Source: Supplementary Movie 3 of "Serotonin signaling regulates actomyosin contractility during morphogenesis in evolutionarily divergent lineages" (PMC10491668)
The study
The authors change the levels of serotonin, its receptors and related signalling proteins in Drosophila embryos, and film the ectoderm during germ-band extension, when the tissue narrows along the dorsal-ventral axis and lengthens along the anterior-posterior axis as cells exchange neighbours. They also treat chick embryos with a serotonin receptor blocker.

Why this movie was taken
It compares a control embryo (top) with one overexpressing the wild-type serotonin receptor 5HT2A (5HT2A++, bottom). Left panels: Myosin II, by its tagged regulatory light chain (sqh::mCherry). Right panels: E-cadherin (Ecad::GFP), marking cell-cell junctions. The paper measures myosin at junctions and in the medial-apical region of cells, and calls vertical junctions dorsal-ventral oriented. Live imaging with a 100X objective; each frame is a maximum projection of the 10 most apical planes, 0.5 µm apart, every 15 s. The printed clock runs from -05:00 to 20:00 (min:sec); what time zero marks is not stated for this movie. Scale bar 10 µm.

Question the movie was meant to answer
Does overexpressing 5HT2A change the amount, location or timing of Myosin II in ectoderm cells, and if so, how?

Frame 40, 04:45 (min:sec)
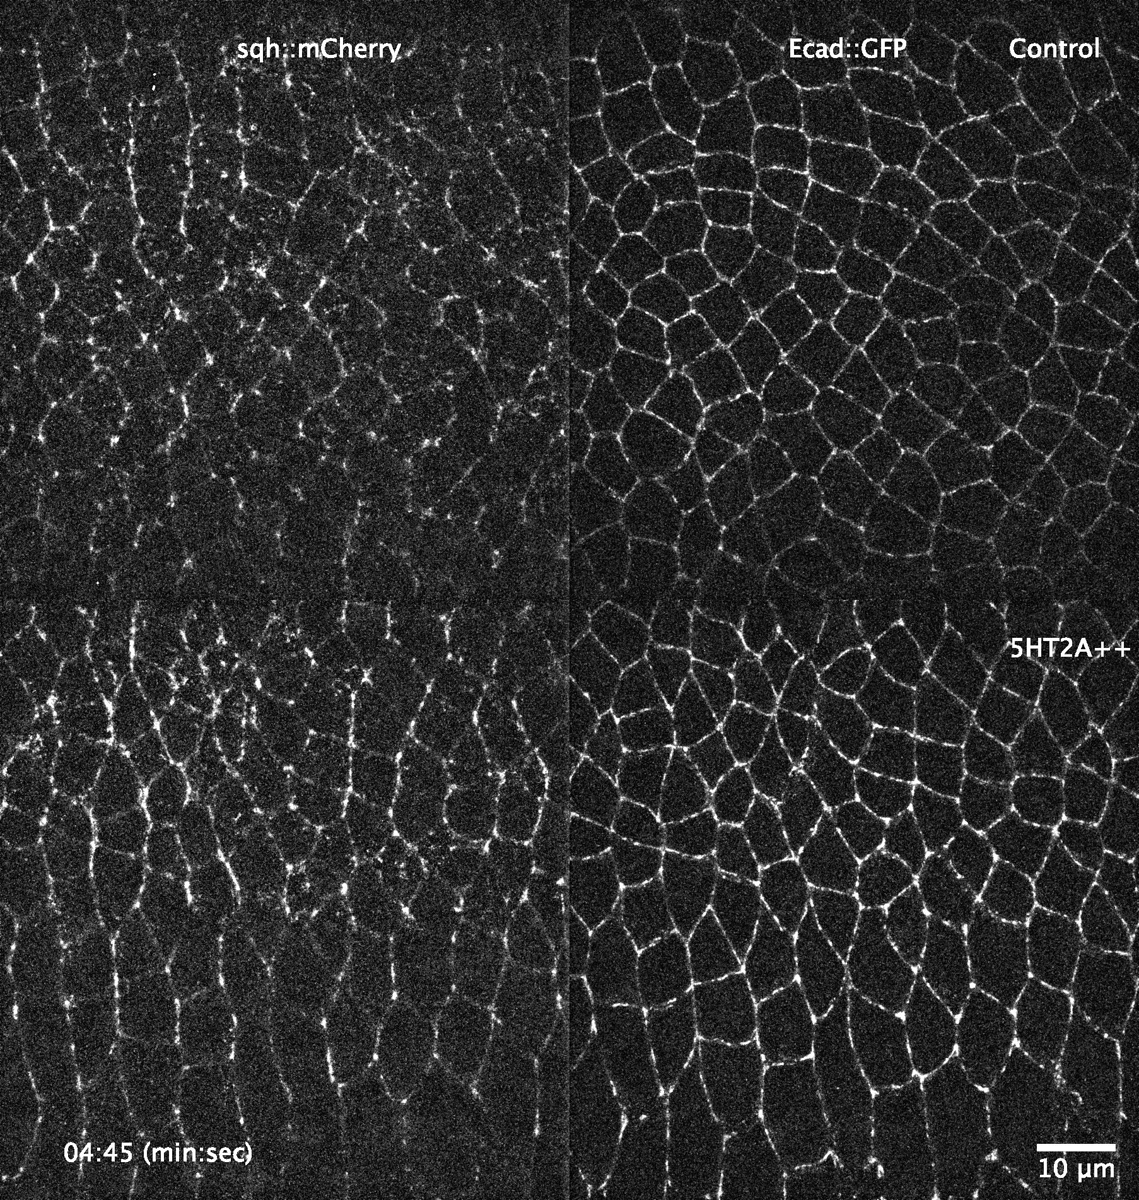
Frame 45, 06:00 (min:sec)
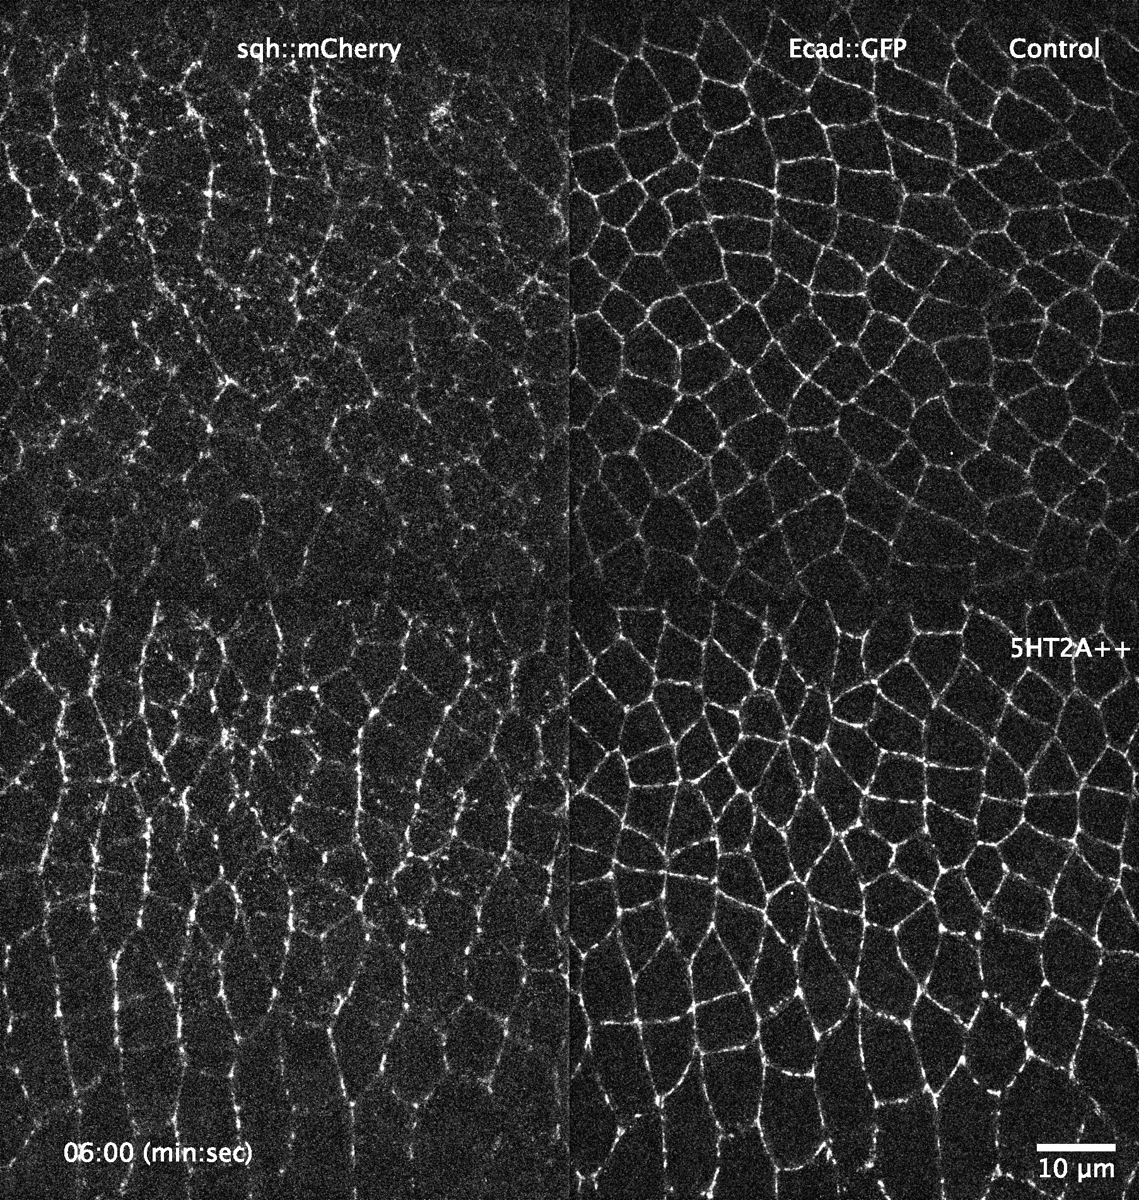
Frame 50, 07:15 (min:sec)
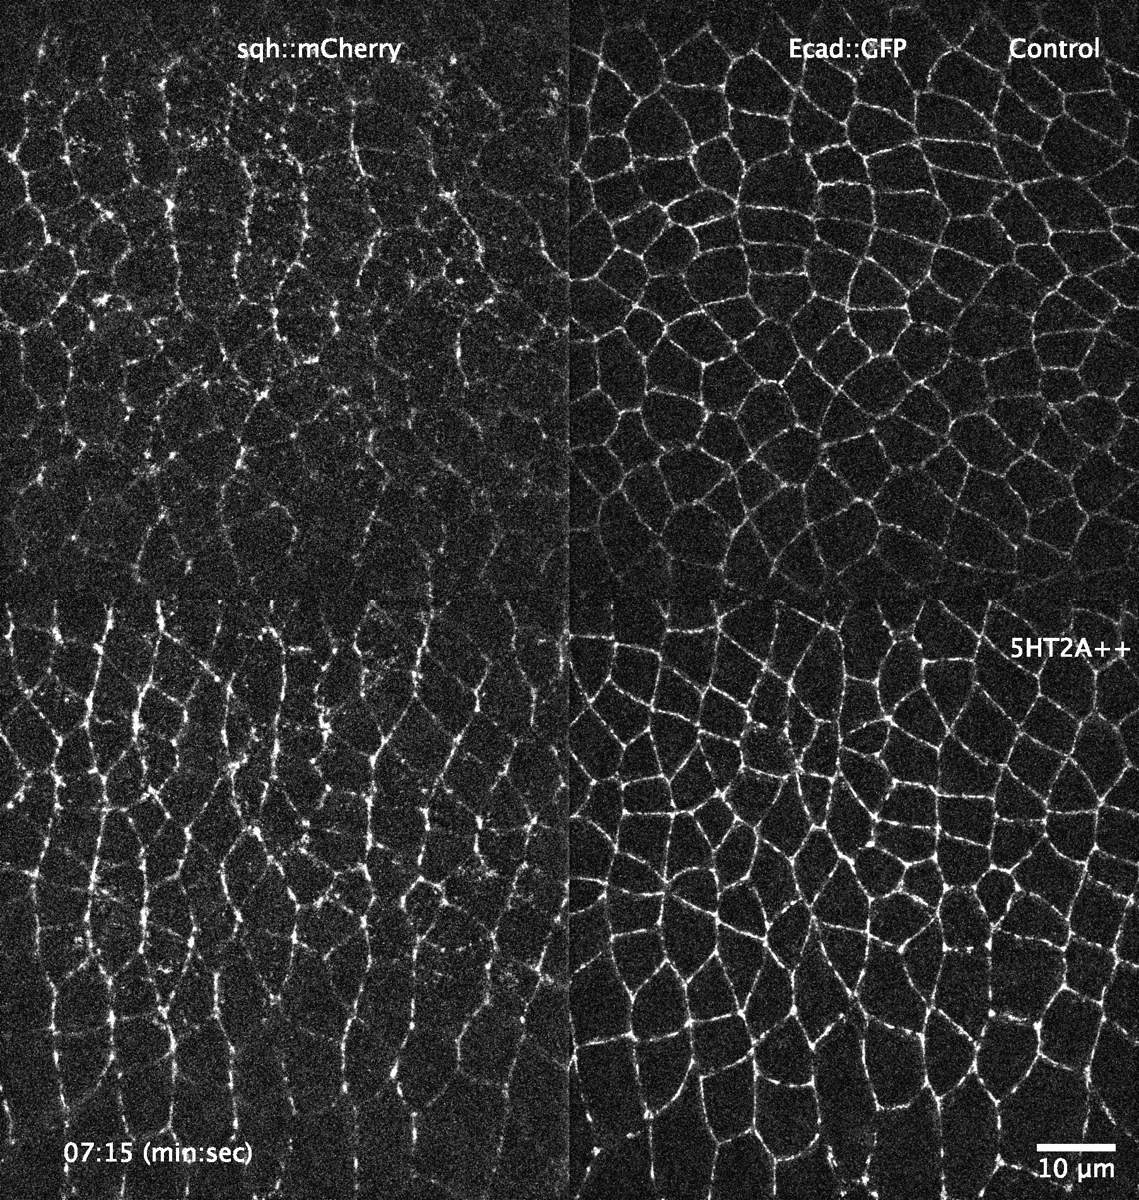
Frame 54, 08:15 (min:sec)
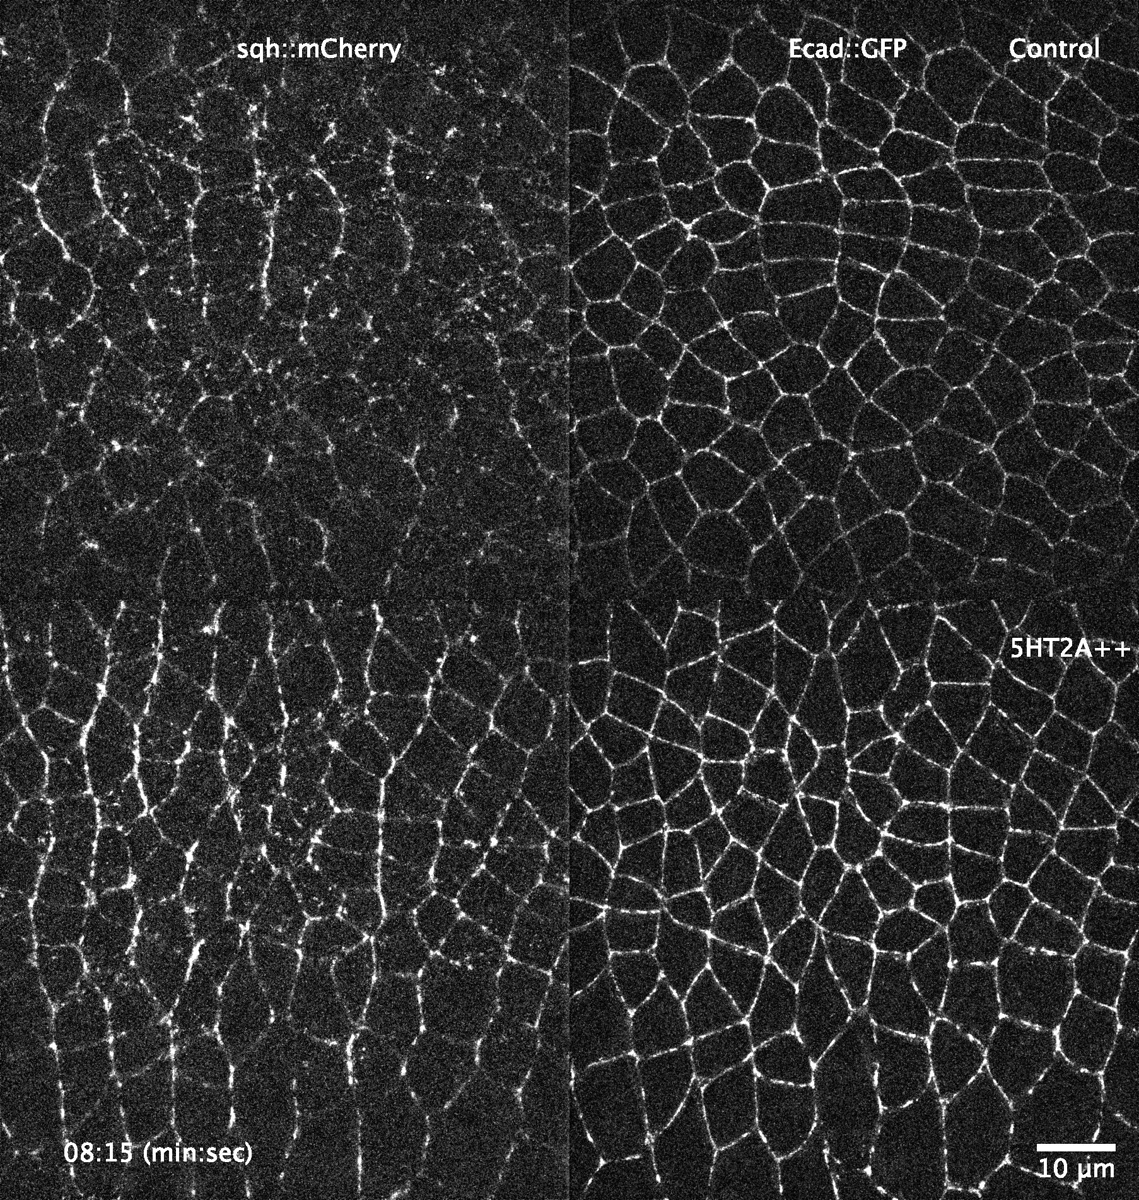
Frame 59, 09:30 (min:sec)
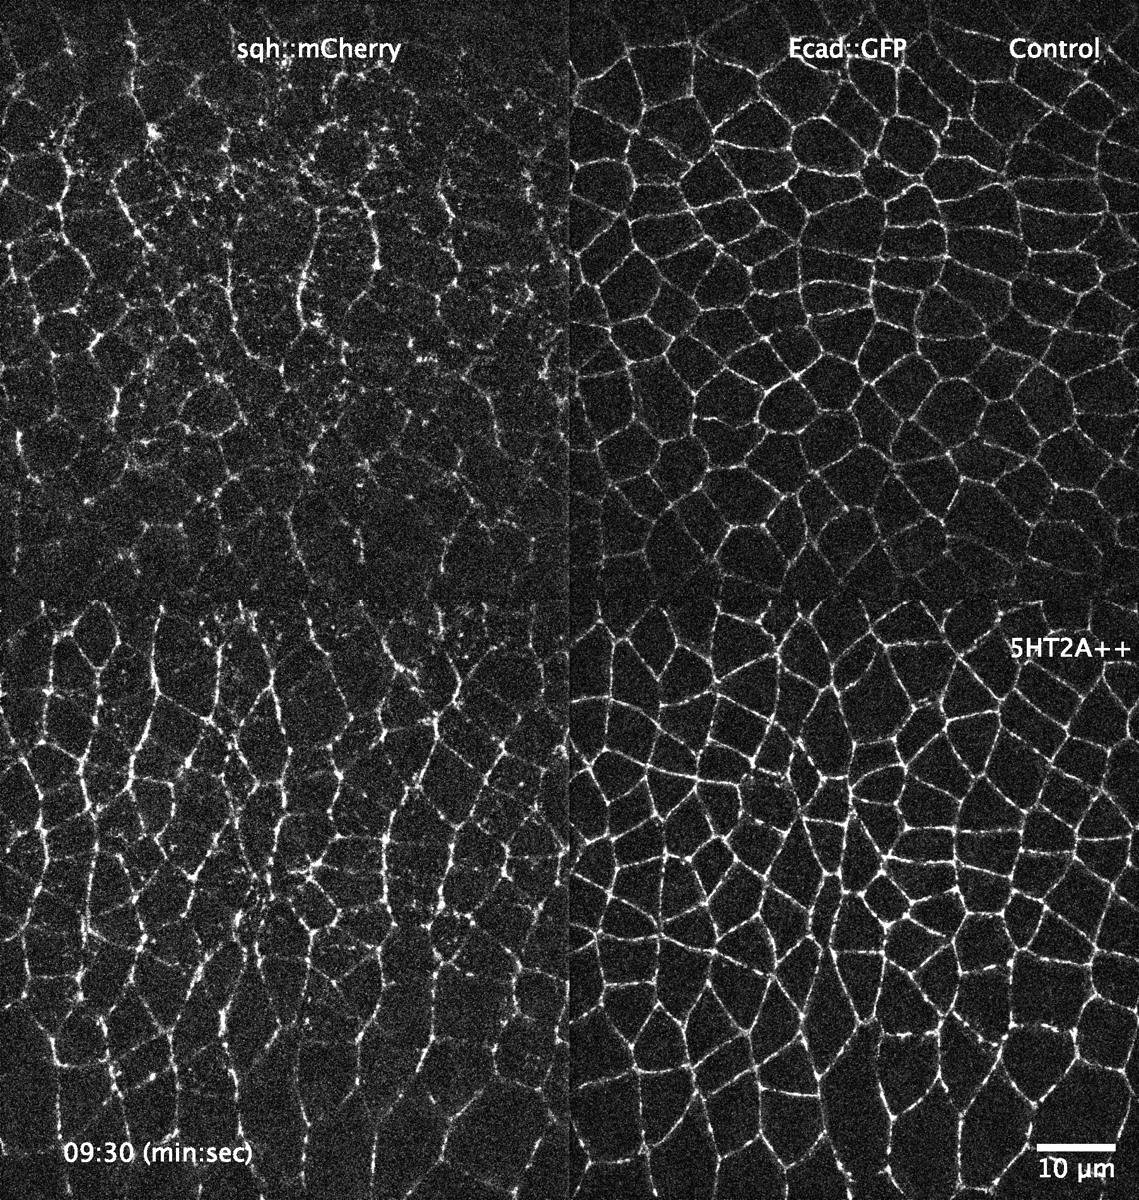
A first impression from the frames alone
Extra receptor separates a persistent junctional myosin pool from a medial pool that still pulses. Seen: from about 02:00 the 5HT2A++ sheet carries brighter and more numerous vertical sqh::mCherry cables. Apical puncta come and go in both sheets. Control lines often fragment during medial rounds, whereas most 5HT2A++ cables survive them, although single stretches thin and re-form. Inference: the receptor may mainly raise junctional retention or reloading of myosin rather than the overall drive to contract. The aspect worth pursuing is cable lifetime through medial pulses, not just the mean amount. One embryo per genotype, with staging and depth as caveats.

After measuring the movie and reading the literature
Brighter myosin cables, but not longer-lived ones
In one fly embryo with extra serotonin receptor, the motor protein myosin is brighter along cell edges, as the paper reports, but none of twelve filmed sheets shows a detectable drop of edge myosin after mid-cell myosin pulses, and the extra steadiness seen here mostly goes away when equally bright edges are compared.

What could not be tested comes first: these movies cannot measure myosin turnover, and no stage- and depth-matched replicates are offered. Retention or reloading therefore stays untested.

During germ-band extension the ectoderm carries a pulsing medial myosin pool and a junctional pool, already described as distinctly regulated (PMC6258672). The first reader proposed that extra 5HT2A receptor lets the junctional pool outlive medial pulses.

The myosin panel is rotated 3 degrees against the E-cadherin panel here, so an overlay misplaces myosin by up to about 2 µm near the edges. I corrected this, tracked cells on E-cadherin and read myosin on aligned junctions.

Seen: vertical-junction myosin is 1.6-1.7 times control from about 10:00, with fewer medial puncta that still pulse. In this single pair, horizontal-junction myosin and E-cadherin rise about as much, so depth, brightness or stage may contribute.

The persistence claim weakens under measurement. Fluctuations have similar absolute size and decay equally fast, so a brighter cable fades from view less often. Two analyses leave 5HT2A++ steadier in every brightness-matched bin; a third, applied alike to all movies, does so in 2 of 4. Counting all three 5HT2A++ sheets (Movies 3, 6, 8), it is steadier in 3 of 11 matched bins. Evidence against me: about half as many losses relative to each junction's own mean, and one Trh++ sheet steadier than its control in 4 of 4 bins.

The link to medial pulses was not found. No panel of 12 shows a significant junctional drop after medial peaks; in 11 of 12 dips were no more frequent after peaks, the Movie 2 control being the exception. An artificial 30% drop was detected in 12 of 12, a 15% drop in 9 of 12, but not in this movie's control, so smaller drops there remain possible.

The paper plots the robust part: DV myosin up, medial not increased, cables like parasegment boundaries whose junctions mostly do not shrink, repeated in Figs. 2 and 3, with more Rho1-GTP on DV junctions. Lifetime was not plotted in any figure I opened. FRAP has shown stabilised myosin at a pupal boundary (PMC10022687), so the idea is reasonable.

Verdict: the amount difference is confirmed and published; the lifetime reading is not supported. Limits: one embryo per panel, 15 s sampling, projected 8-bit video of unknown display scaling, possible reuse of embryos across movies.

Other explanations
1. Slower loss or extra reloading of junctional myosin (first reader). For: checks in this movie; Trh++ in 4 of 4 bins. Against: 3 of 11 matched bins across three 5HT2A++ sheets, same decay time. Decisive test (FRAP) cannot be run. About 10%.

2. Medial pulses strip control junctions but not 5HT2A++ junctions. For: visual impression; in the Movie 2 control, dips were slightly more frequent after medial peaks (0.388 vs 0.358). Against: in 11 of 12 panels dips are no more frequent after peaks, and none has a significant drop. Drops under about 30% in this movie's control are not firmly excluded. About 4%.

3. Focus, depth, brightness or stage mismatch supplies part of the difference in this pair. For: AP myosin and E-cadherin rise 1.6-1.8x like DV myosin; control dims toward its lower edge. Against: medial signal falls; the paper's larger sample finds DV-specific gain. About 50% as a contributor here, not to the published effect.

4. Junctions persist because they shrink less. For: fewer T1s, more rosettes in the paper; longer tracks here (median 45 vs 32 frames; broken tracking also shortens tracks). This is persistence of the junction, not retention of myosin. About 50% as a contributor.

5. More Rho1 activation at junctions, raising amount. For: Fig. 4g shows Rho1-GTP up on DV junctions at T10 and T15. It explains amount, not lifetime; it is compatible with the best explanation.

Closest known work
Nearest: PMC10491668 (source; opened). Same genotype and movie: junctional rise without medial rise, non-shrinking cables. Left over: fluctuation and pulse-coupling statistics, which here give a largely negative result.

PMC10022687 (opened, passages): FRAP shows myosin stabilisation (immobile fraction up about 52%) at a forming compartment boundary in pupal abdomen. Same idea, other tissue, direct turnover test, no receptor.

PMC6258672 (opened, passages): pulsatile medial and junctional myosin in the same ectoderm are distinctly regulated pools.

PMC4915814 (not opened; abstract): myosin at stripe boundaries during germ-band extension.

From memory only, not found in checks: the 2019 work on RhoGEFs and Gβ13f/Gγ1 in junctional contractility.

Left as new: nothing established.

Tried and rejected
(a) E-cadherin masks on the unregistered myosin panel, invalid through the tilt. (b) Fixed-threshold survival as lifetime: follows brightness. (c) Narrow-mask fluctuation: shared with E-cadherin (r about 0.55), replaced by a ridge measure, still r about 0.6. (d) My earlier statement that a 15% drop would have been seen in this movie's control: wrong; 15% only cancels its positive baseline, 30% is detected. (e) My earlier '10-25% steadier at matched brightness' as a firm result: only 2 of 4 bins in the common pipeline. (f) Lost medial-to-junction gain in 5HT2A++: 2 of 6 controls only, not myosin-specific. (g) Shuffled-pair control scattered (up to +0.079±0.045 and +0.078±0.031), so gains of this size are near the method's noise. (h) Saturation: under 0.6% of myosin pixels at 255, text included.

